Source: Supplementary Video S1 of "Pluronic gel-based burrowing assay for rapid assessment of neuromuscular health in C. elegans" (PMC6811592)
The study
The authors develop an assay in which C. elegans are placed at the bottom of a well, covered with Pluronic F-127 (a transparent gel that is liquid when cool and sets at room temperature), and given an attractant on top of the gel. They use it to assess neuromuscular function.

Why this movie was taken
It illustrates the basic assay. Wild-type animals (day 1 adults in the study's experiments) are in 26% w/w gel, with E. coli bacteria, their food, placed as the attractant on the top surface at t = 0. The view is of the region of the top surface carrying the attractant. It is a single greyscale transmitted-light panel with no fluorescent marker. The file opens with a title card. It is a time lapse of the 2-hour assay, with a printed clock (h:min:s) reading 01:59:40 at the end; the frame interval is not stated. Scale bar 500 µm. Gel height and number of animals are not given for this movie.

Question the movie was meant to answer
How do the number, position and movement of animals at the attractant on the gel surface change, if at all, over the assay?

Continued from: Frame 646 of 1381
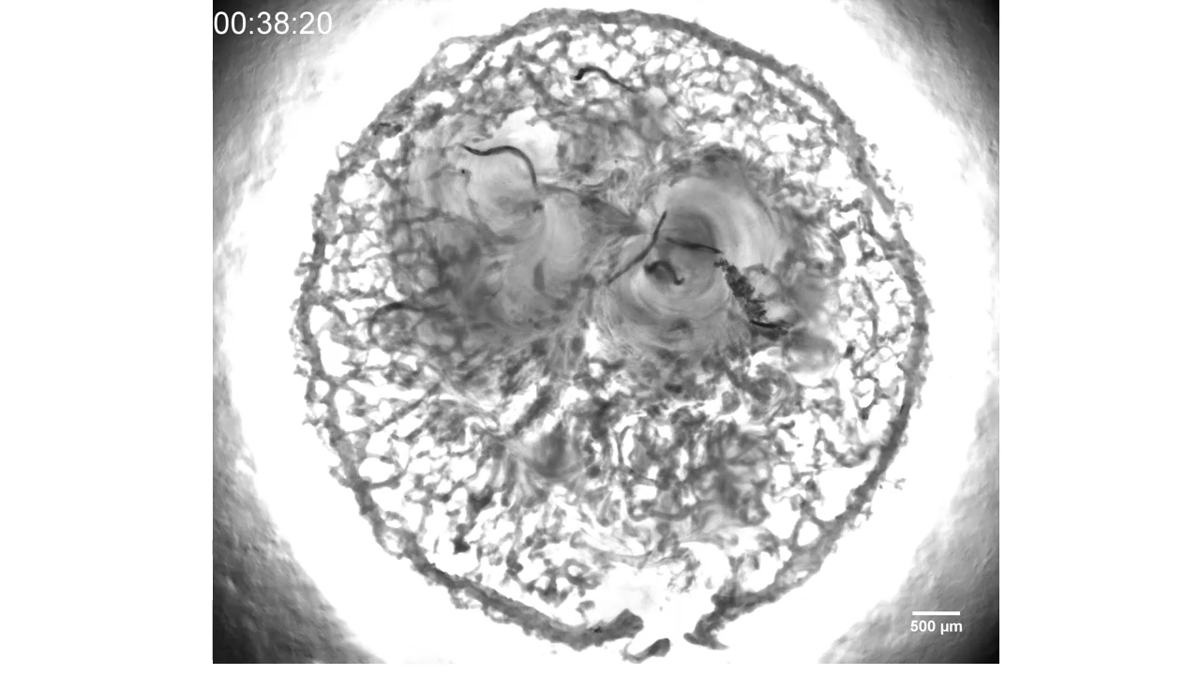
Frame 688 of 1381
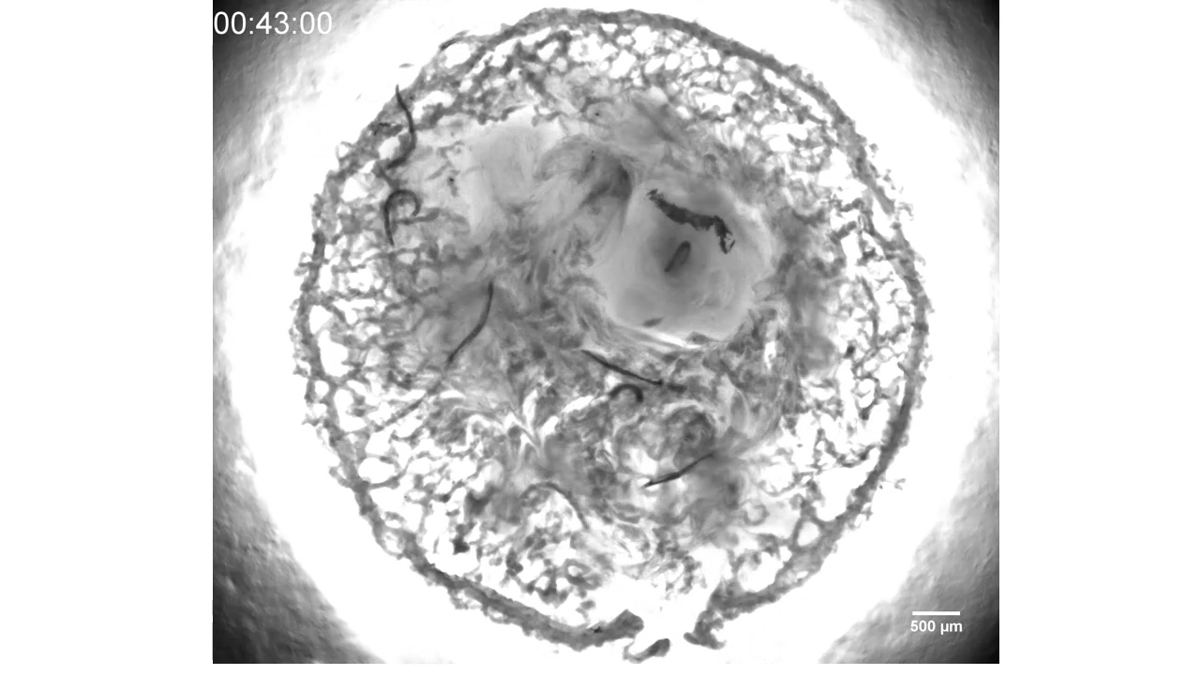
More worms are now working the food, and over a wider area: about seven or eight bodies or body pieces are visible at 43:00, against five at 38:20. Bodies appear in the little-disturbed lower half from about 38:40, and several are there by the end. Some are probably new climbers, though others could have travelled from the upper patch.

Food does not hold every animal in place. One worm crosses the upper rim outward at 39:00, slides along the outside for nearly 2 mm, and turns back across the rim at 40:20–40:40. Fleck-like marks stay in the gel where its bends had been, probably grooves. Its rear end then stays fixed just outside until 43:00 while the front sweeps over the bacteria, so firm gel at the rim seems to grip it too. The upper-left worm's anchored posture ends by 40:00. Another body appears outside the lower rim at 41:00.

In the right-hand clearing, a body piece stays near the centre while sweeping motions smooth the swirls into a nearly uniform suspension about 1.7 mm across. The grainy clump is pulled inward and turned, with worms touching its ends, so muscle work is moving the clump as well as stirring the bacteria.

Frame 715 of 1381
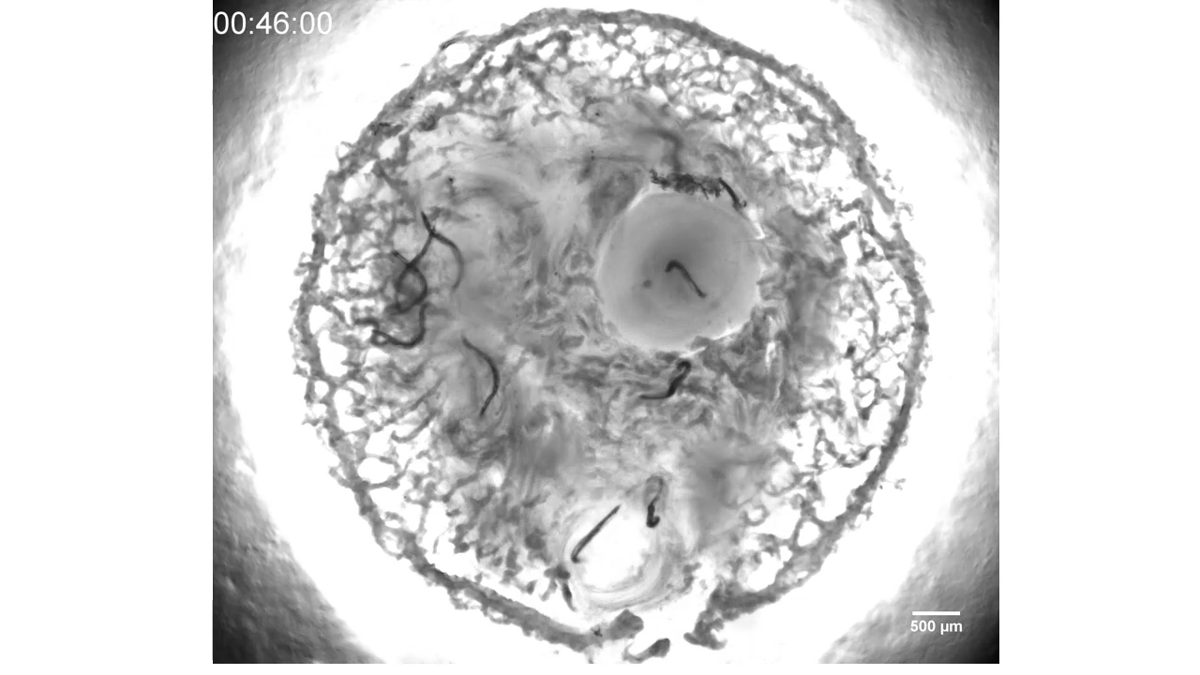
About seven to nine bodies or body pieces are visible in most views now, so the worms are holding their numbers at the food while redistributing. Some stay put: the small arched worm below the round clearing keeps almost the same place from 43:00 to 45:00, then straightens and refolds nearby. Others roam the left half, changing position by a body length or more between views, and two or three overlap there by 46:00. That could be a meeting at a dense patch or chance crossing; one view cannot show aggregation.

The worm at the centre of the round clearing keeps bending around one spot, with about 0.4 mm of it in focus. Its surroundings become a smooth, nearly circular pool with the clump now at its edge. Yield-stress materials form such sharply bounded "caverns" around a stirrer, so its muscle work is probably keeping this zone fluid. Two worms near the broken rim open another clearing ringed by curved bacterial streaks, suggesting the same process.

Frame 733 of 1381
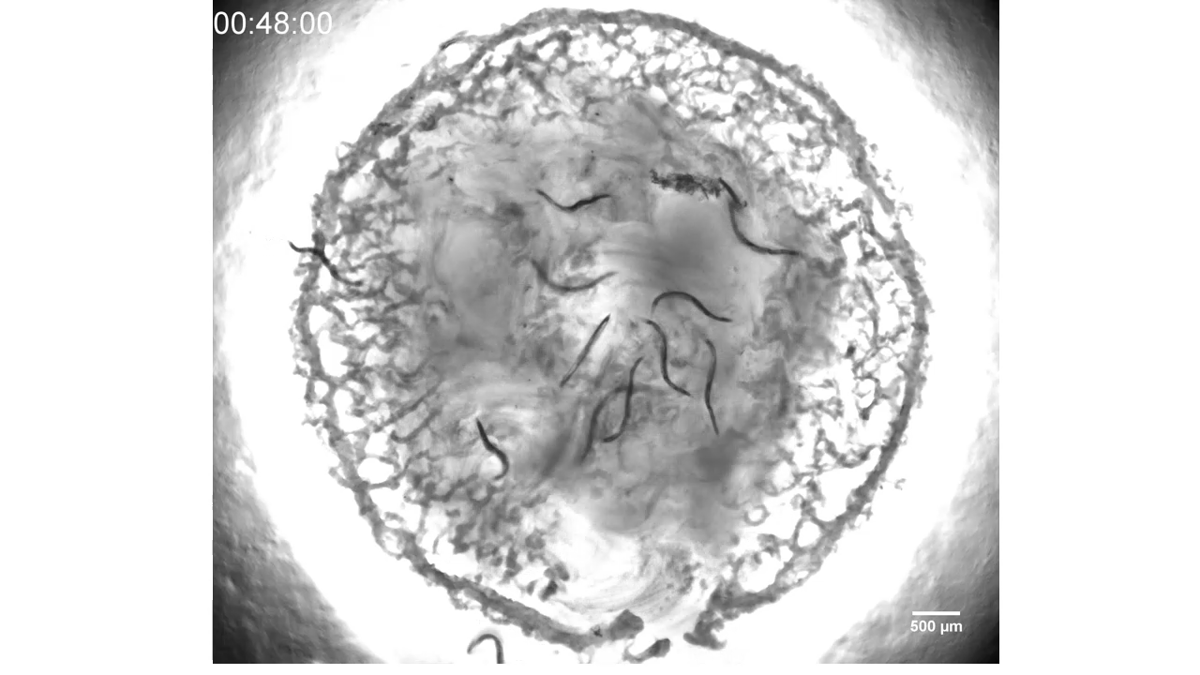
More worms are at the food, about 11 to 13 bodies or body pieces at 48:00 against seven to nine before, and they now gather below the round pool. The left-hand group separates by 46:40, so that overlap was brief rather than stable aggregation. New climbers, animals changing depth or travellers from elsewhere could all explain the rise.

Worms cross the pool's lower edge from 46:40, and their bending stirs bacterial strands into it until its sharp boundary is mostly gone by 48:00. Neighbouring softened zones are probably joining, which would explain why many whole bodies are now in focus and travelling rather than anchored. One worm at lower left is an exception, bending around nearly the same spot from 46:40.

Another animal enters from outside the left margin at 47:00 and reaches the rim by 47:40, crossing it by 48:00. This inward path fits attraction to food, but one track cannot exclude chance. Another appears below the rim, so worms also use gel beyond the patch.

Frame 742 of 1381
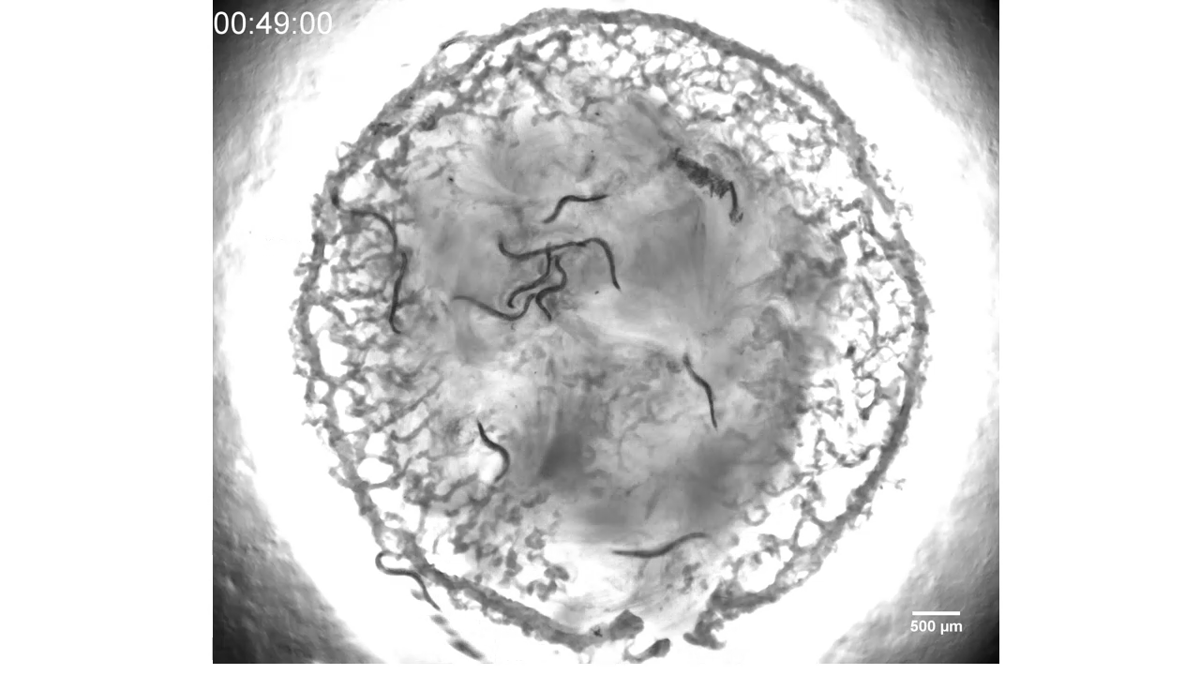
The worms are now swimming or crawling freely enough through the softened layer to redistribute within seconds, while their number holds at about 11 to 13. The group below the old round pool breaks up by 48:20; several bodies overlap at the grainy clump, mostly leave by 48:40, and about four are tangled left of the pool by 49:00. These shifting contacts suggest frequent encounters in fluid food, though temporary attraction to dense bacteria or each other remains possible.

Other animals remain tethered in place. The lower-left worm and one to the right of centre each keep one end nearly fixed while the other moves, so firmer gel probably still grips parts of the layer.

The left-hand entrant was probably two crossing worms: two bodies separate, and both lie inside the rim by 49:00. Another worm travels along the outside to the lower-left rim, touches it at 48:40, then folds back without crossing, perhaps turning at resistant, dense bacteria.

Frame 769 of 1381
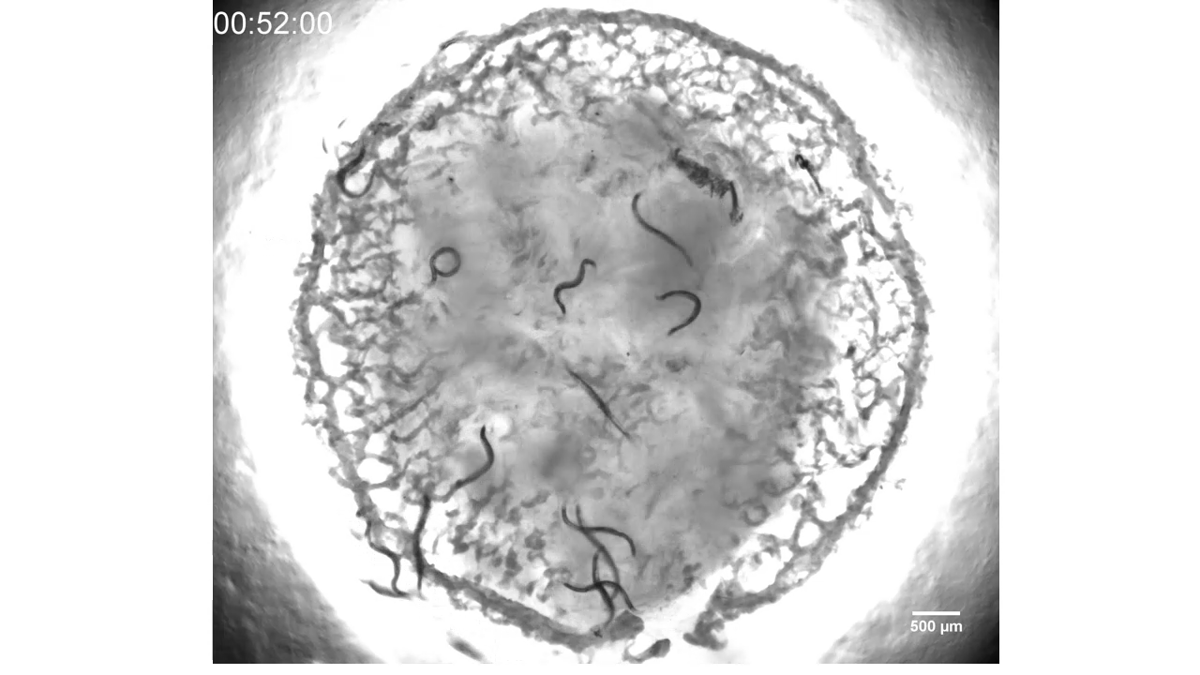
New climbers are still reaching the food at about 50 minutes, bringing visible bodies or body pieces to roughly 12–14, slightly more than before. The clearest arrival is near the bottom of the patch: a blurred dark spot at 50:20 becomes a sharp, compact body piece at 51:00 and a short upright segment at 51:40, as expected of a worm rising nearly end-on. Another small, contorted piece appears in the upper-right margin at 51:40, probably a second emergence through firmer gel.

The tangle left of the pool persists until 50:20 and then disperses, while several worms meet at the bottom by 52:00. Such short-lived groups fit encounters better than stable aggregation. The right-of-centre worm's fixed posture ends by 51:00, but the lower-left animal keeps one end in place, so the gel still seems patchily firm.

At the lower-left rim, worms tangle by 51:40 and one spans it at 52:00, so the dense bacteria are not an absolute barrier. Swimming and bending continue to blend the central streaks into a more even suspension.

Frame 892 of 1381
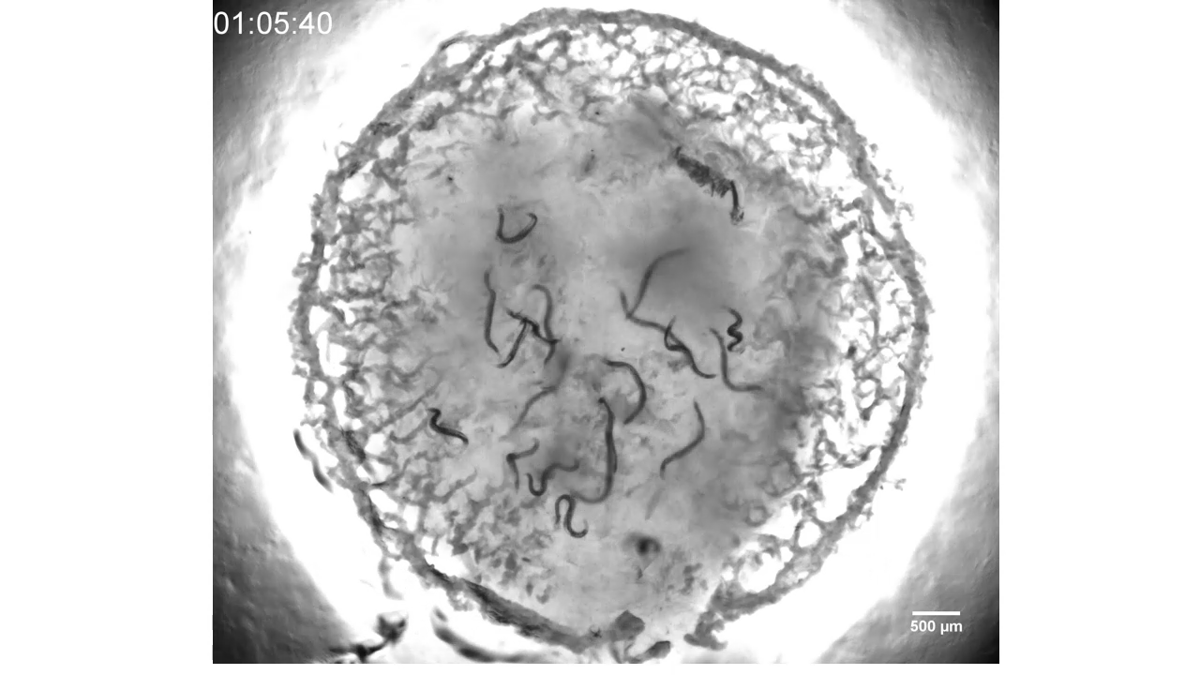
More worms are now at the food: about 18 to 20 bodies or body pieces are in focus at 1:05:40, against 12–14 at 52:00. Climbing probably continues: near the left strands a compact dark piece sharpens at 1:01:00, and about 0.5 mm of body is in focus 40 seconds later, as fast as the earliest breakthroughs. One end then holds its place through 1:05:40 while the rest bends, so this animal looks tethered like the first arrivals.

Firm gel around the patch now records movement. A worm bends along the outside of the left rim at 55:00 and is back across it by 55:20, leaving sharp dark crescents where its bends lay, which then keep their shape. They are probably grooves pressed into the gel, and easily mistaken for bodies.

Outside the lower-left rim a real worm holds nearly the same place from 54:20, then pulls away at 1:03:40 and has gone beyond the field by 1:05:00, leaving a fixed mark. Proximity to food neither guarantees entry nor holds an animal. Most others occupy the softened central and lower zone, where groups form and break up within minutes; the upper and right-hand strands show little stirring.

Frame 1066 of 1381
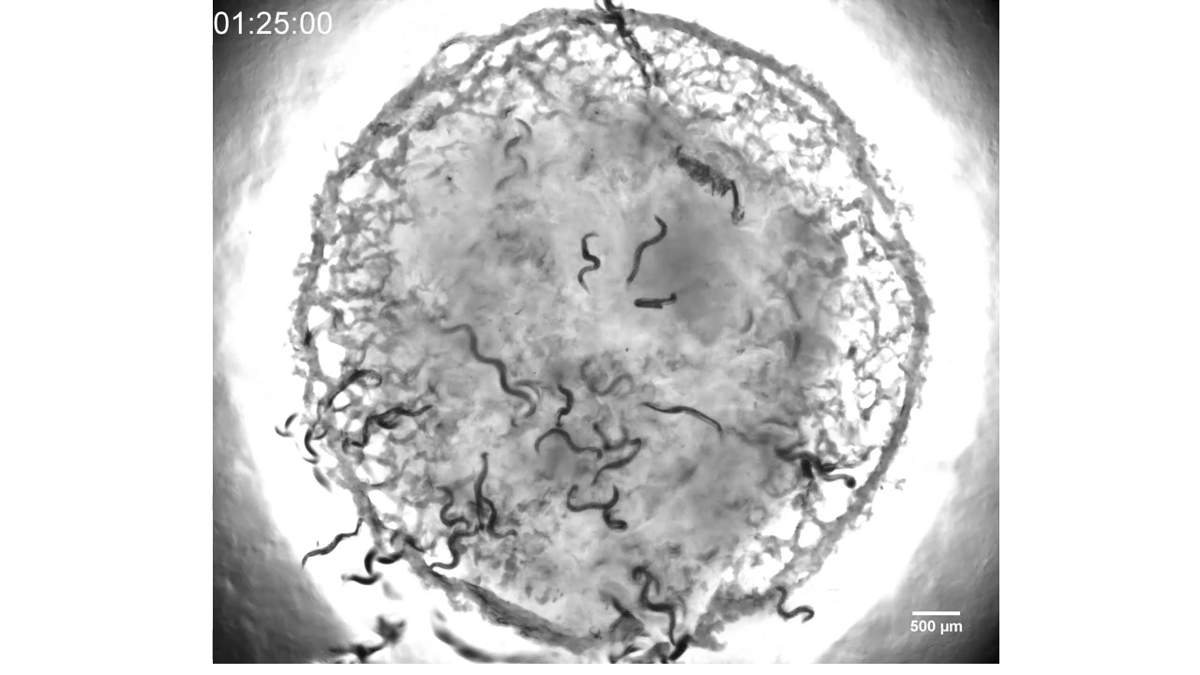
Worms now make trips from the stirred centre out to the rim, while numbers at the food rise modestly, to roughly 20–25 moving bodies at 1:25:00 against 18–20 at 1:05:40. One leaves the upper centre at 1:16:00, reaches the top rim by 1:17:40 and is heading back inward by 1:18:40. Another pushes from the softened zone to the top rim between 1:24:20 and 1:25:00, and a third reaches the right-hand rim by 1:25:00. Traffic also runs the other way: a worm outside the lower-left edge at 1:24:20 is close to the rim by 1:25:00. Roaming around food, depletion or crowding could drive the trips.

Each passage leaves wave-shaped marks that then stop changing, such as one at the lower-left rim made around 1:16:20 and others at the left rim from about 1:20:40. Most dark shapes at the edge are therefore probably grooves in firm gel, not waiting animals.

At 1:12:00 several bodies radiate from one dark, blurred point below the centre. It may be a shared burrow, sparing later climbers some muscle work, or dense bacteria that attract them. The blurred spot near the bottom has gone by 1:18:40, compatible with an emerged climber. Central groups still re-form between views.

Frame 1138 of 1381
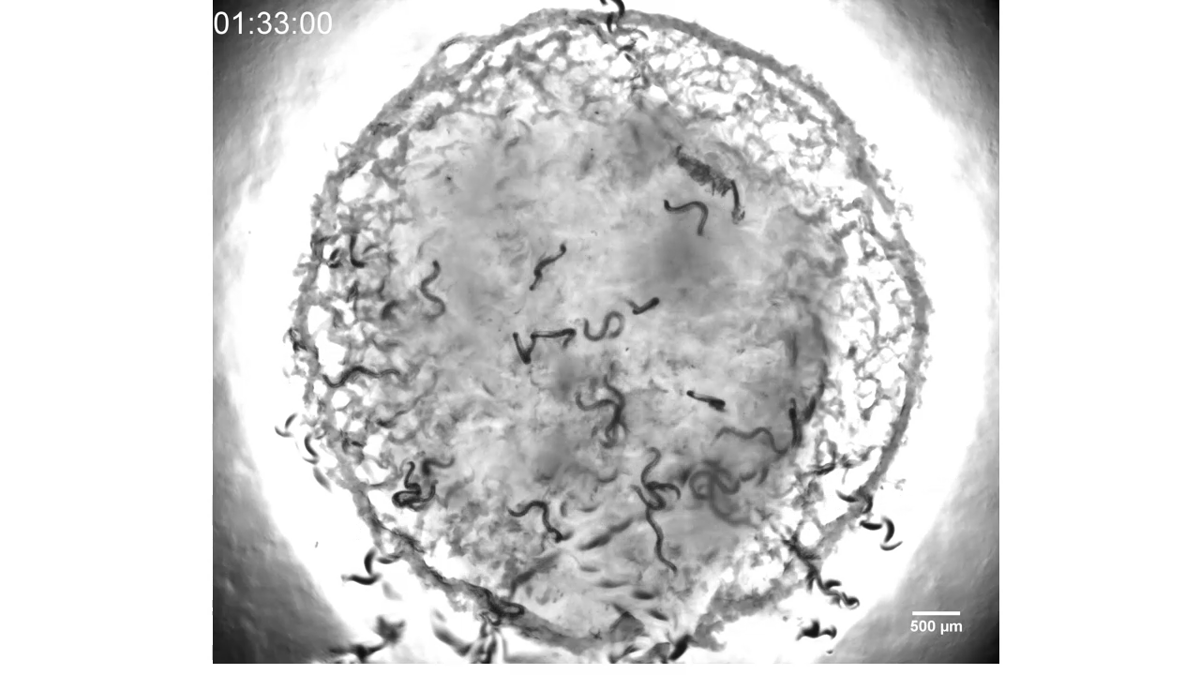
The worms keep roaming and regrouping in the stirred food, but the number no longer rises: roughly 20 bodies are moving at any time up to 1:33:00. Several gather near the centre by 1:27:40, form a radiating tangle by 1:30:20 and mostly disperse by 1:31:40. Another tangle, blurred and probably deeper, forms at lower right by 1:33:00. One worm above centre stays in place until 1:31:40, then has shifted slightly, if it is the same animal.

Burrowing writes its own record as it happens. From 1:30:00 a dark line grows across the lower patch behind a bending worm at its tip; the tip covers about 2.5 mm in a minute and crosses the bottom rim at 1:31:00. The line stays for a while after the worm has passed, then breaks up, so it is a trail, probably a groove or furrowed bacteria. Dark crescents outside the left and bottom rim hold their shape throughout, as does a row of dashes near the bottom from 1:26:20, so firmer gel keeps such marks longer than stirred food does.

At the left rim one worm spans the edge and gains only about 0.1 mm in nearly three minutes, so speed varies greatly between animals or places.

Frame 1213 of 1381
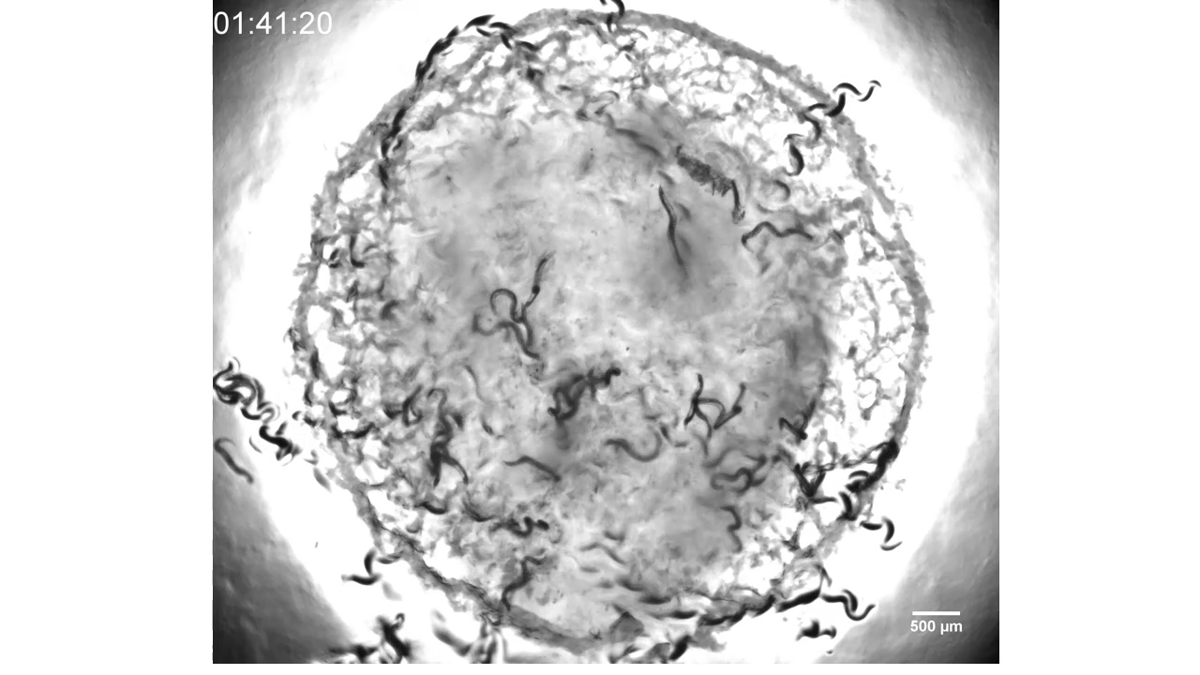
Worms are now pushing through the edge of the food and beyond it, while others keep mixing in the softened centre; roughly 20 bodies are moving. Along the upper-left rim a worm ploughs nearly 2 mm between 1:34:40 and 1:35:20, and a wave-shaped dark chain forms behind it. The chain then stays unchanged through 1:41:20 with no worm in it, so it is a burrow held open by firm gel.

Some animals do leave. The worm spanning the left rim starts outward at about 1:36:20 and reaches the field's edge, roughly 1.3 mm farther, by 1:39:20. A body sliding along that edge from 1:40:20 is probably the same animal turning. A second worm breaks through the left rim at 1:39:40–1:40:00 and reaches the field's edge by 1:41:20, leaving a contorted chain of marks. The first gains only about 0.4 mm a minute, against more than 2 mm for the worm at the upper-left rim, so gel stiffness alone does not set the pace; depth, effort or motivation probably differ. Depleted food, crowding or exploration could prompt leaving.

A central tangle at 1:34:20 disperses by 1:35:40; another forms below it by 1:41:20, so grouping stays transient.

